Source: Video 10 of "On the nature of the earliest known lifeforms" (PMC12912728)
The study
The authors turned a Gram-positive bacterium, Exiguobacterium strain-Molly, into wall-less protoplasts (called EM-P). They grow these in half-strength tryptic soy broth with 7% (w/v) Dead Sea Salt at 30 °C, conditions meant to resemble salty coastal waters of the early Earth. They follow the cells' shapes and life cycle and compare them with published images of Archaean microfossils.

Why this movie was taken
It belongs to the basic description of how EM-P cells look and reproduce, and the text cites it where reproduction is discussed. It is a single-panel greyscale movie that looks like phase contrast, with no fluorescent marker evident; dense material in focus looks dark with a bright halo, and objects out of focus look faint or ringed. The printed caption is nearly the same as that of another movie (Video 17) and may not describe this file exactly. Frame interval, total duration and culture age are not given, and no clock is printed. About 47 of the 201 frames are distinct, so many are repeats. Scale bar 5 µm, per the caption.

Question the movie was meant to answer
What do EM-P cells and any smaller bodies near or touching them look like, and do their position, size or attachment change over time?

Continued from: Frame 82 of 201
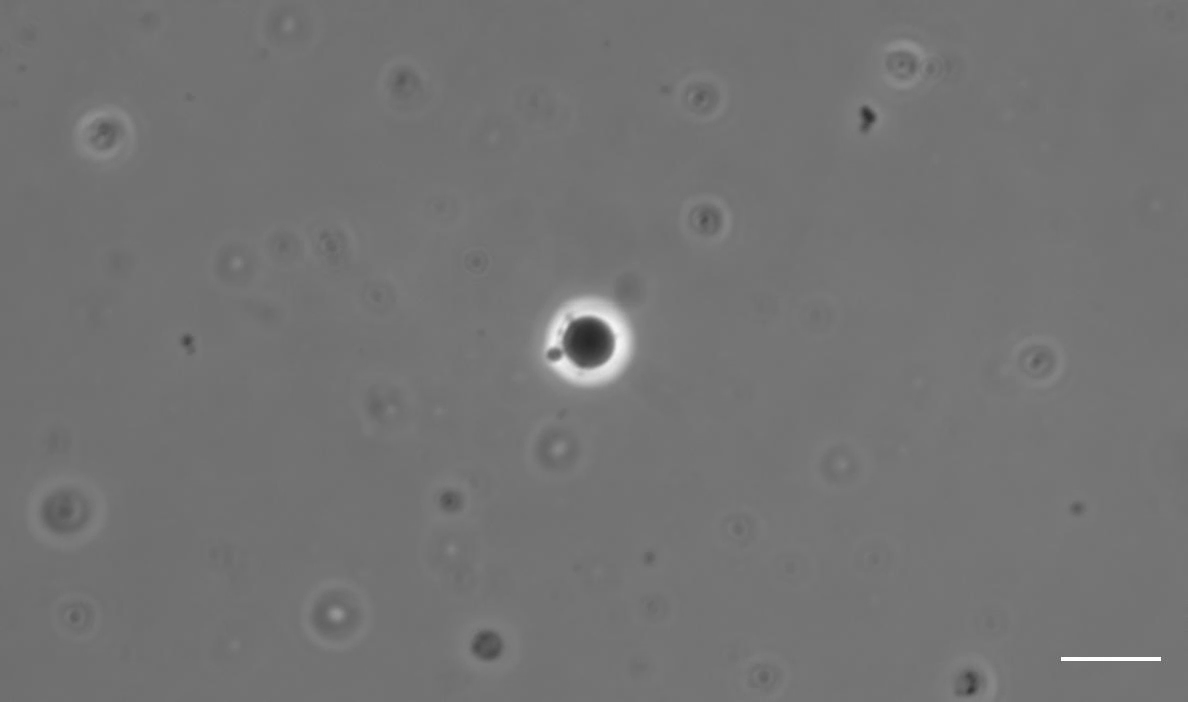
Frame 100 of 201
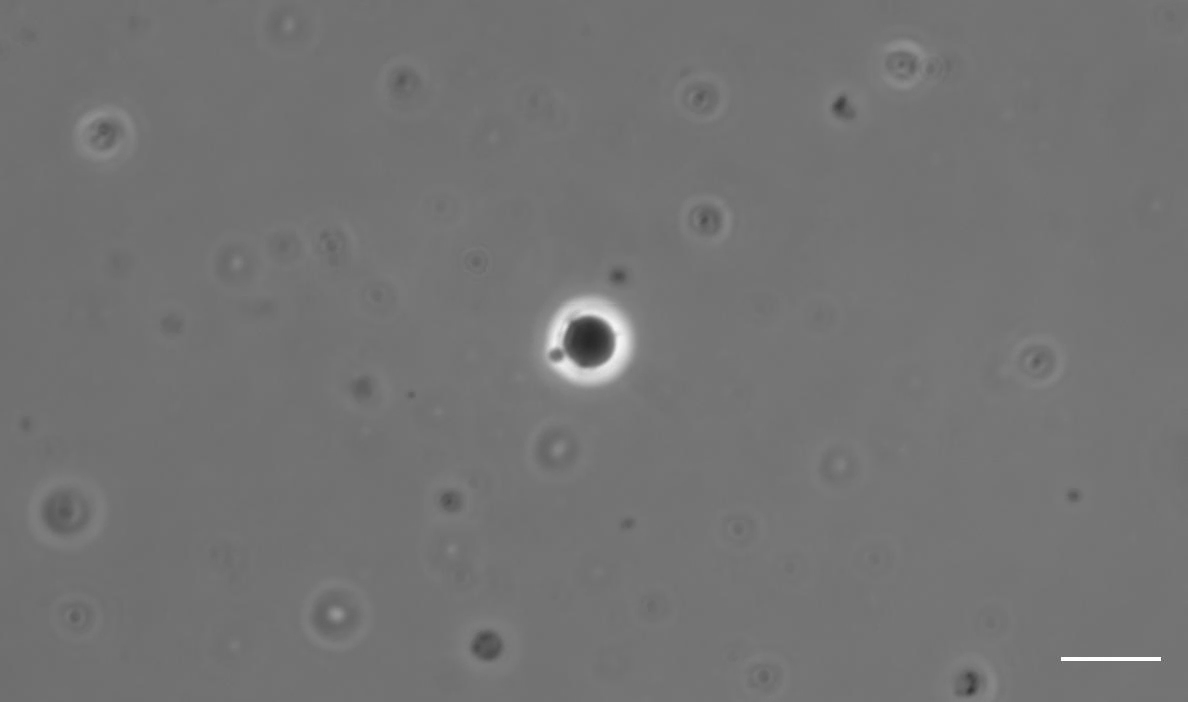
The free bodies around the large cell are being carried along together. The upper, branched and far left-hand clumps each travel about 1.1–1.4 µm in nearly the same direction while the settled spheres stay put, which points to a slow current with Brownian motion on top. The visitor is still unattached and moving past. It stays a broad smudge for most of the interval, about 3.2–3.4 µm from the cell's centre, then comes back into focus as a compact dark body at 3.6 µm. Its fading was therefore vertical drift, and a small body appearing suddenly beside a cell need not be a new release.

The companion remains at about 1.75 µm, darkening and paling slightly without growing or separating. The beads on the nearby margin become harder to see. Since their visibility keeps varying, this probably reflects tilting of a thin structure rather than its loss.

The tiny body beside the smaller pale sphere moves around its margin, 1.5–1.8 µm from the centre, and fades to a faint spot. Weak association, or a free particle lingering there, could both explain it. The moving clumps turn and blur, with no clear break-up.

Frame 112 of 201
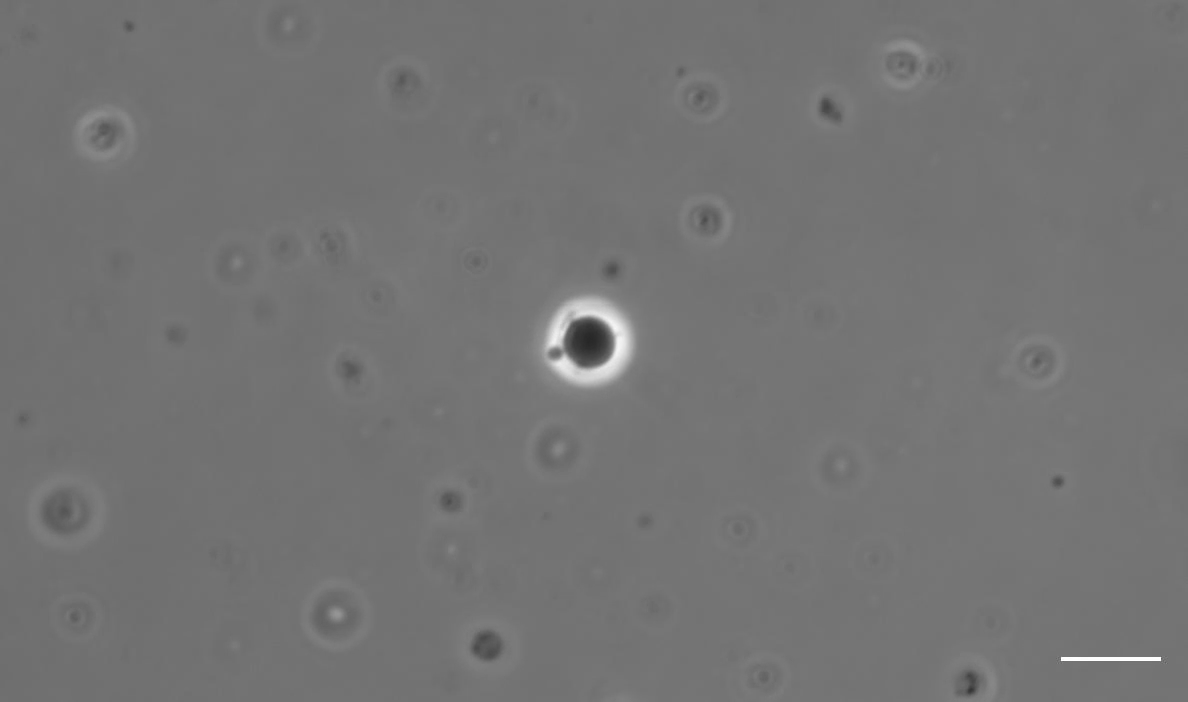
The large cell's visitor stays free. It lies outside the halo, 3.6 to 3.9 µm from the cell's centre, sharpening, blurring and partly sharpening again as it moves through the focal plane. The companion remains at about 1.75 µm, with no measurable growth, neck or separation. Free bodies nearby keep shifting and the companion does not leave, which favours a lasting hold, though not necessarily a birth connection.

The faint structure on the same margin shows more clearly as a thin line in the halo. Its return supports tilting rather than loss, but whether it is a membrane strand or adhering material remains unresolved.

The branched clump, still defocused, travels about 1.1 µm, looking elongated and then more compact as it turns; the upper clump shifts 0.6 µm and shows its lobes. Neither clearly splits. The tiny body beside the smaller pale sphere becomes distinct again about 1.6 µm from its centre, close to where a faint spot already lay, so it has probably sharpened into focus rather than just been released.

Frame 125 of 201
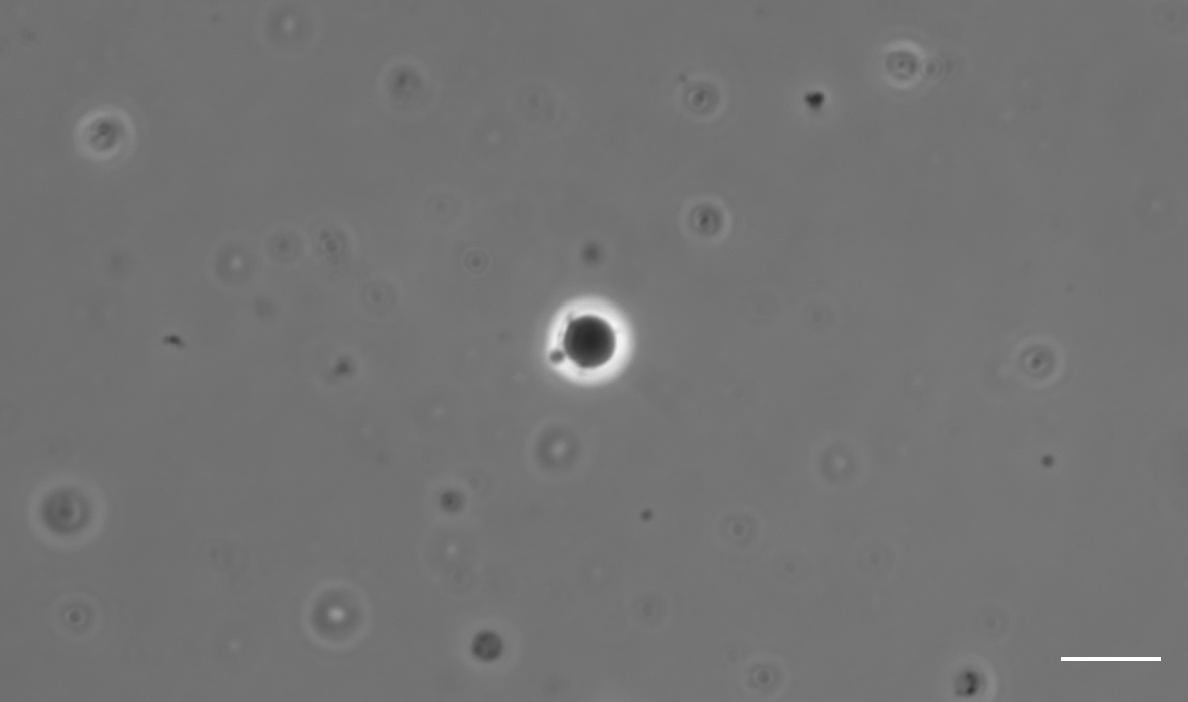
The visitor moves off from the large cell. It never came into contact, so this is a free body passing and not a bond breaking. It backs away from 3.8 to about 4.5 µm from the cell's centre, mostly late in the interval, blurring as it goes. The companion stays at about 1.75 µm, shifting about 0.2 µm along the margin. Neither it nor the round, dense cell grows or pinches. The thin marginal structure now looks like a short strand or row of beads reaching the cell surface, still within its earlier variation.

The far left-hand clump sharpens almost in place from a round smudge into a narrow, bent form. It showed about three bodies when last in focus, so blurred roundness does not show that a body is spherical. The upper clump drifts about 0.9 µm and tumbles from elongated to compact and lobed, without splitting.

The tiny body near the smaller pale sphere fades and faintly returns, slightly closer at 1.4 µm. That argues against a daughter being released, though weak attachment or chance diffusion could both explain it.

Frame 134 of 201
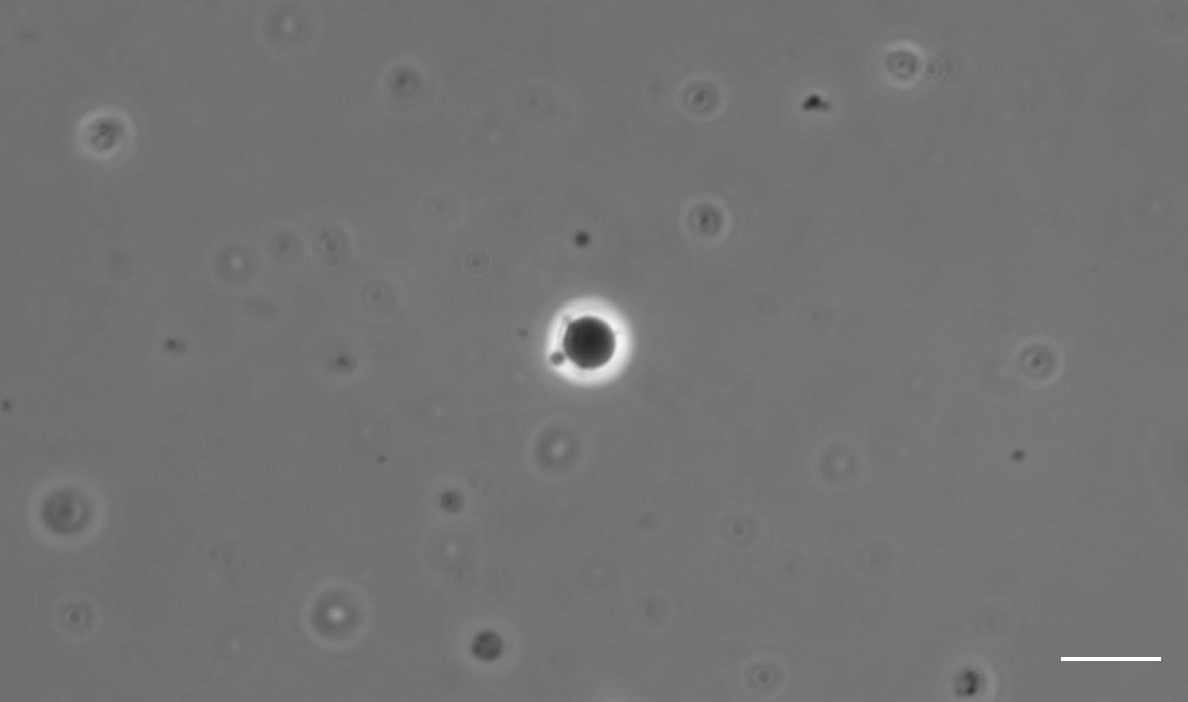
The large cell gains another close neighbour that was not born from it. A tiny body about 3.3 µm from its centre becomes distinct, on the same side as the attached companion. A faint trace was already present farther out, at roughly 4.4 µm, so it most likely diffused inward and rose into focus. Seen only in this frame, it could be mistaken for a fresh daughter.

The earlier visitor keeps leaving, from about 4.4 to 5.2 µm, and sharpens into a compact dark sphere, so it has kept its contents. The companion stays at 1.8 µm with no growth or neck, and the cell remains round and dense.

The upper clump turns almost in place from compact to three-lobed, while the narrow bent form blurs again; both changes fit tumbling and focal drift. The tiny body beside the pale sphere is no longer at its margin. A faint smudge about 2.3 µm from the sphere's centre may be the same body, which would favour diffusion over attachment.

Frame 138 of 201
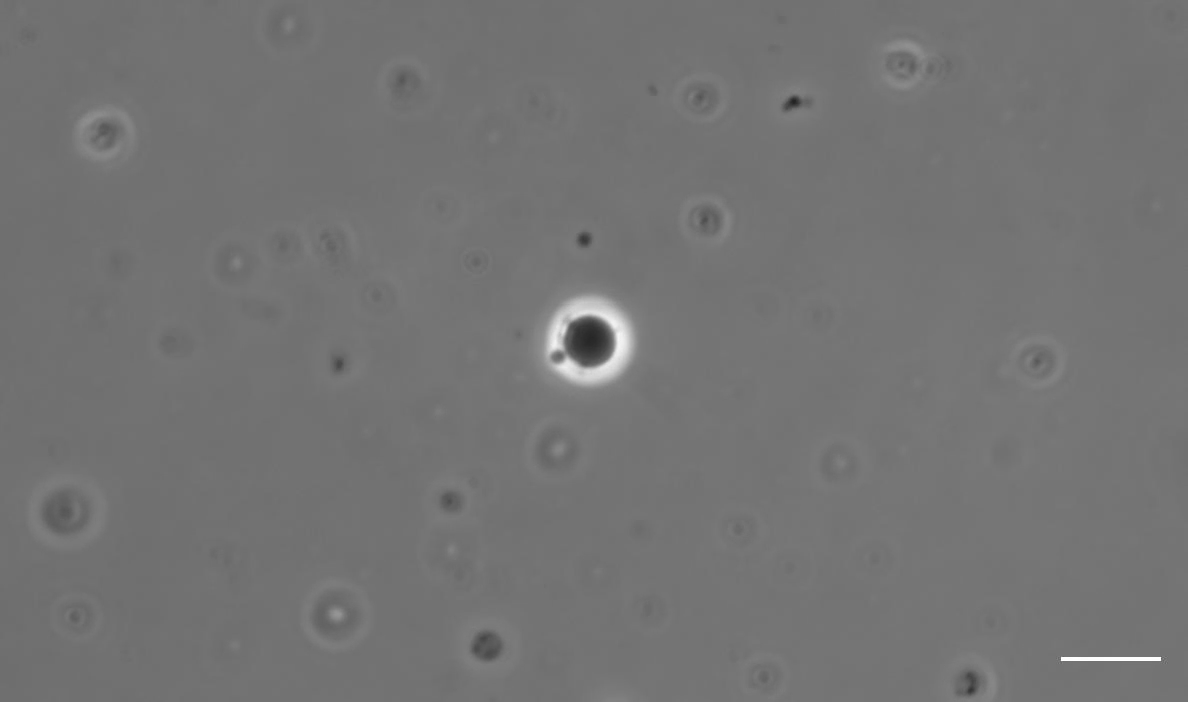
The large cell holds only its existing companion; the tiny newcomer shows no sign of being captured. That newcomer pales almost in place, about 3.5 µm from the cell's centre, probably by leaving focus, since it never reached the membrane. The earlier visitor stays compact and dark at about 5.2 µm, barely moving this time. The companion remains at about 1.75 µm and the beaded marginal structure persists, with no growth, neck or pinching, so the hold looks stable but its origin is still open.

The faint smudge I had noted near the upper pale sphere sharpens into a tiny body at about 2.4 µm from the sphere's centre. It is clearly separate from the sphere, which fits a free particle better than an attached daughter, although no release was seen.

The upper clump drifts about 1 µm and tilts so that one lobe pales while still seeming joined. Left of the large cell, the branched clump, long a broad smudge, begins to sharpen into a compact dark form, while the farther bent clump blurs. Their opposite changes fit independent focal drift rather than growth or lysis.

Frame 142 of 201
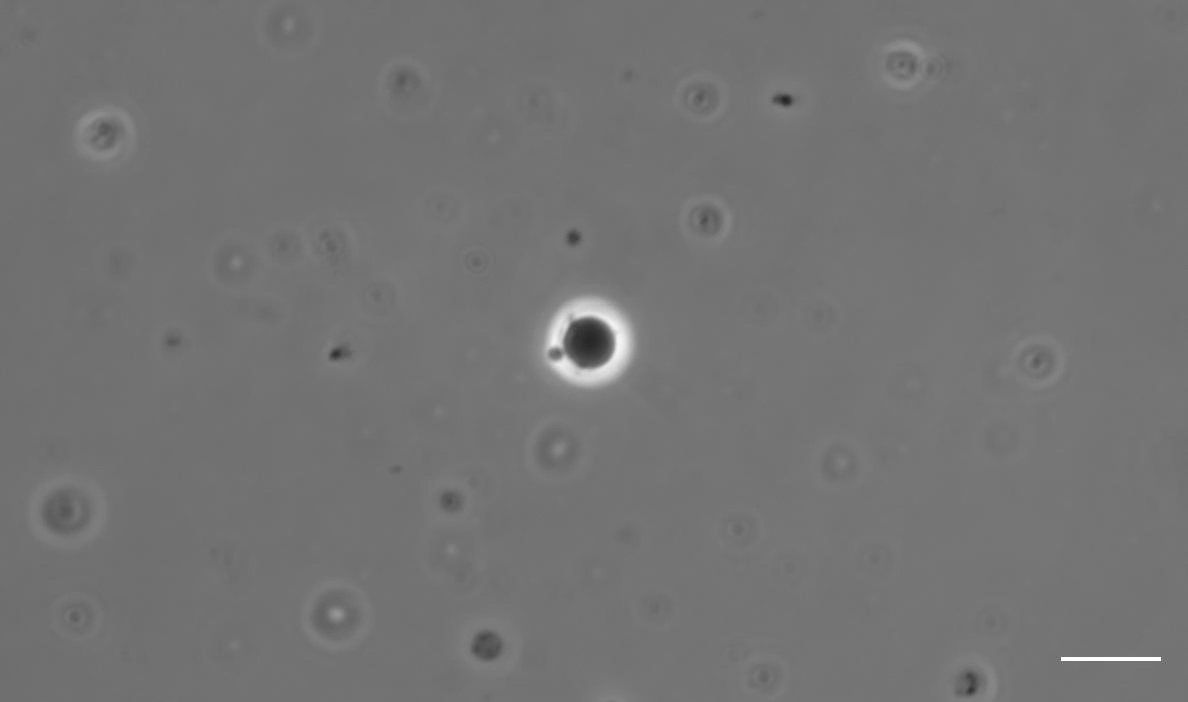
The large cell rocks slightly and carries its companion with it. The companion moves about 0.2 µm around the margin yet stays about 1.75 µm from the cell's centre, and the marginal structure and the fainter marks on the rim turn the same way. That fits rotation of the whole cell better than the companion sliding along the membrane, although some sliding as well cannot be excluded. Neither body grows or constricts. The marginal structure looks less beaded, within its earlier variation.

The tiny newcomer beside the cell is no longer visible, so no capture was seen, though it may only have left focus. The earlier visitor, still compact, drifts to about 5.3 µm.

The faint body now nearly 4 µm from the upper pale sphere is probably the one seen at 2.4 µm; if so, it is moving freely, not tethered.

The upper clump shifts about 0.6 µm and loses sight of its pale lobe, more likely by turning than by detachment. The branched clump left of the large cell sharpens into two joined lobes, having kept together while it was blurred.

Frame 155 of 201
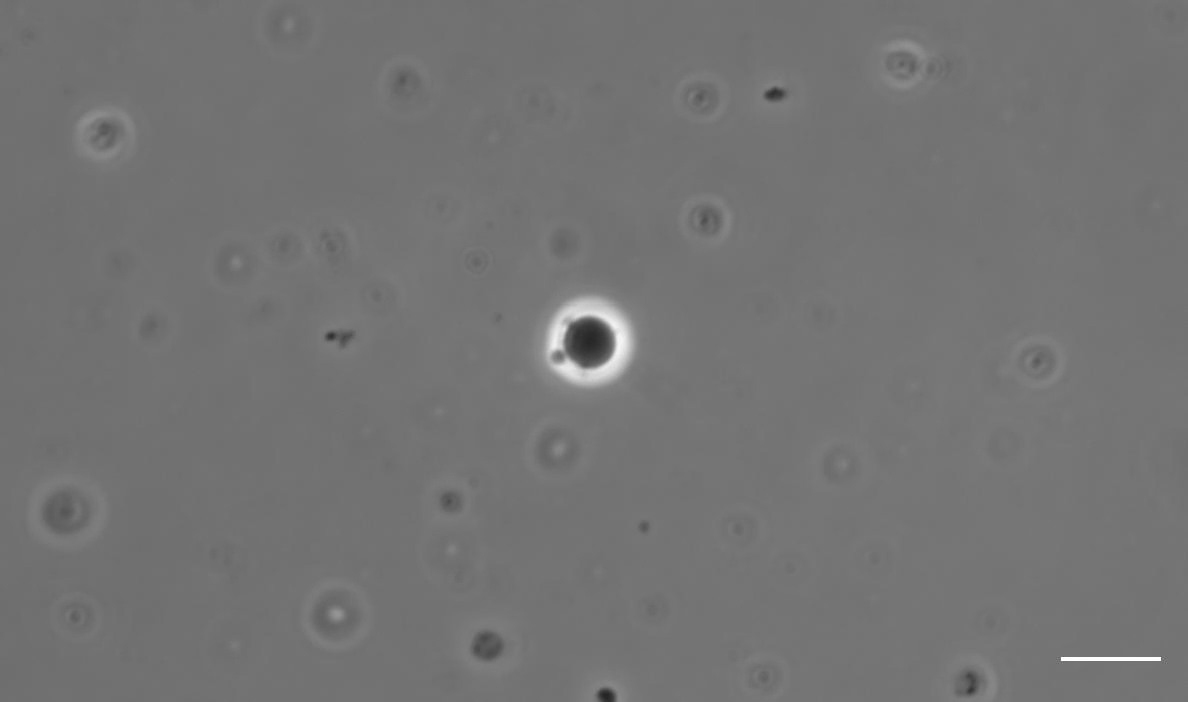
The branched clump left of the large cell is tumbling as a unit. Its two visible lobes close into a compact, almost round form, then open into a branched chain of at least three small bodies, within about 0.8 µm of where it began. Opening that quickly after looking round is best explained by turning from an end-on view, not by fusion and budding, and at least three bodies is what it showed when last sharply in focus. The upper clump likewise spreads into lobes and becomes compact again.

The large cell rocks back: its companion shifts by about 0.2 µm while staying about 1.7 µm from the cell's centre, and the other marks on the margin turn the same way. There is no growth or pinching. The earlier visitor blurs progressively at about 5.2 µm, probably by moving vertically, since it has regained its density after blurring before.

A tiny speck becomes visible about 4.8 µm from the cell's centre. No release was seen, so it probably rose into focus, and it may be the earlier tiny newcomer. A separate dense body enters at the edge of the field, evidently from outside rather than from a cell in view.

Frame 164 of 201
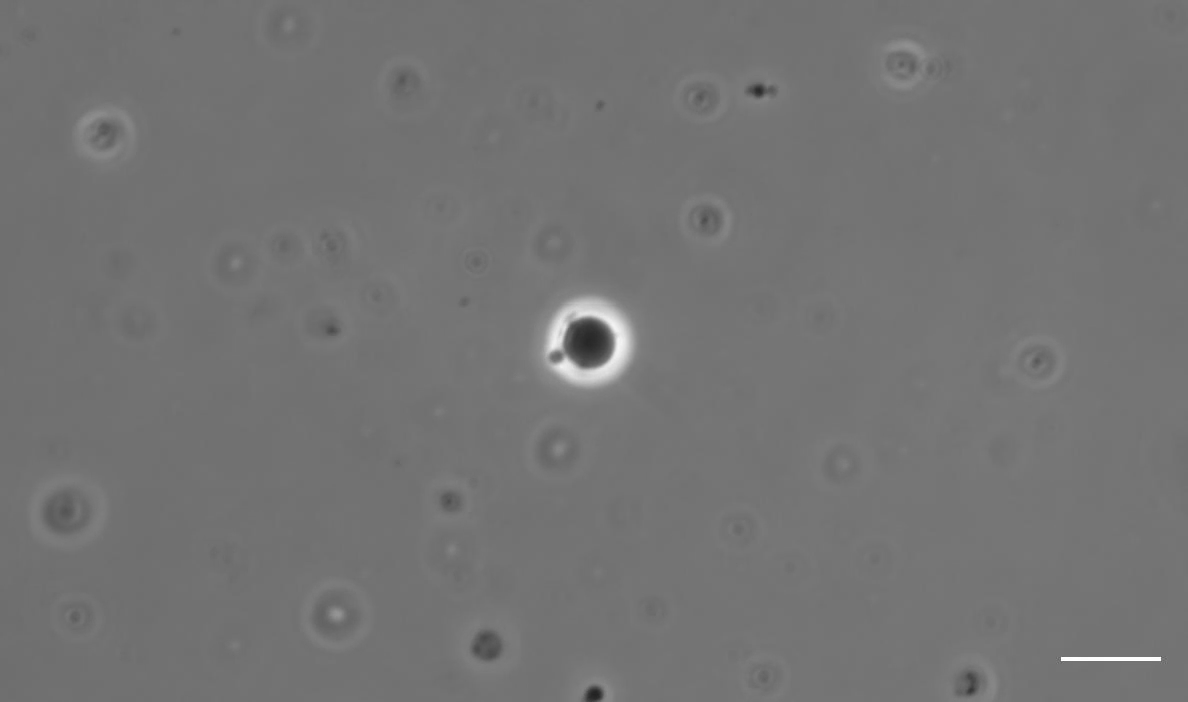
The free body that once visited the large cell is still diffusing vertically, and it shows how little a blurred outline says about cell size or contents. About 5.2 µm from the cell's centre, it changes from a dim smudge to a wide, pale ring, although in focus it was small and dense. Some of the ringed "pale spheres" I have been describing may therefore be small bodies out of focus rather than large or emptied cells.

The tiny speck near the large cell moves from about 4.8 to 6.5 µm away, and others come into view elsewhere, so free specks are common and need not come from this cell. Its companion stays about 1.8 µm from the centre without growing or pinching, and the thin marginal structure persists.

The upper clump turns to show a dense centre flanked by two smaller lobes. The left-hand chain shows a row of bodies, then blurs to one dark point beside a smudge, more likely tilting than breaking up.

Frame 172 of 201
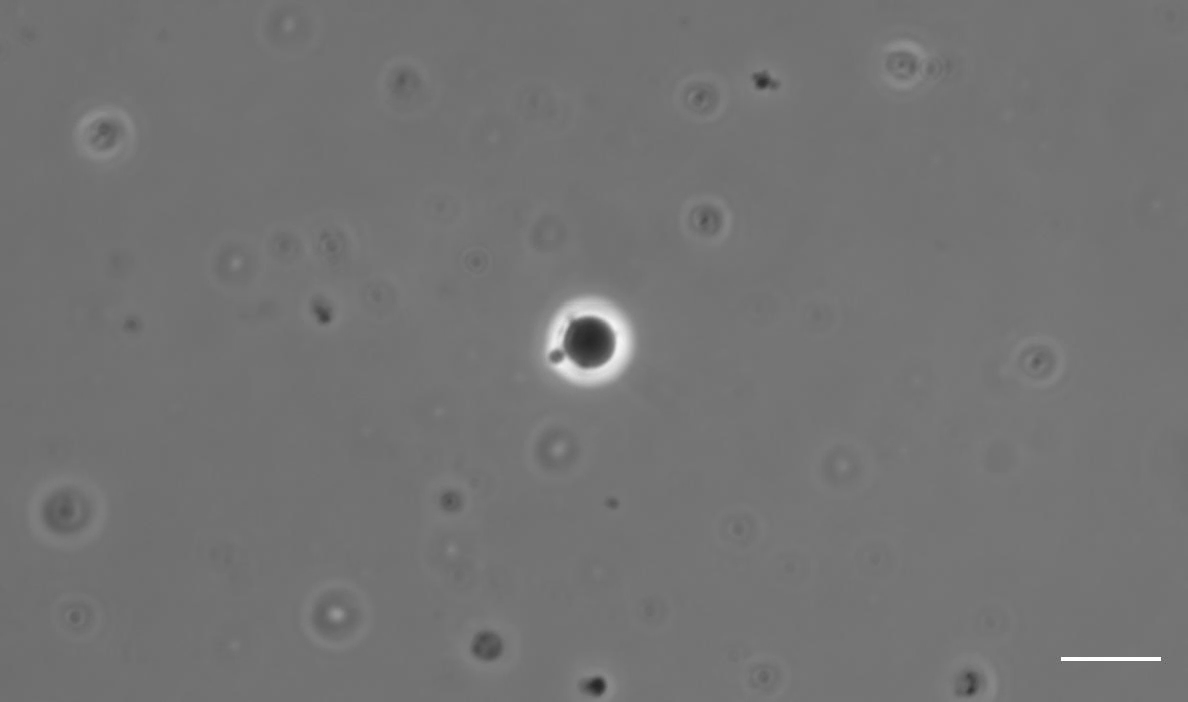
Two objects that looked like faint, pale rings sharpen into compact dark forms. One is the far left-hand clump, which showed about three bodies earlier; the other is a single small body about 8 µm from the large cell, which was already dense before it became ringed. Each stays within about 1.5 µm of where its ring lay, so they moved vertically into focus rather than condensing or being newly made. This is the reverse of the visitor's earlier change, and it strengthens the view that some pale rings are small defocused bodies. The visitor itself, still blurred, is now about 5.8 µm from the cell.

The branched clump regains joined lobes after shifting about 0.8 µm, supporting tilting over break-up, and the upper clump tumbles into an angular form. The dense body at the field's edge shows a smaller partner at its side; since it is also moving into view, this may be pre-existing and is not evidence of budding.

The large cell's companion holds at about 1.75 µm, with no growth, neck or release.

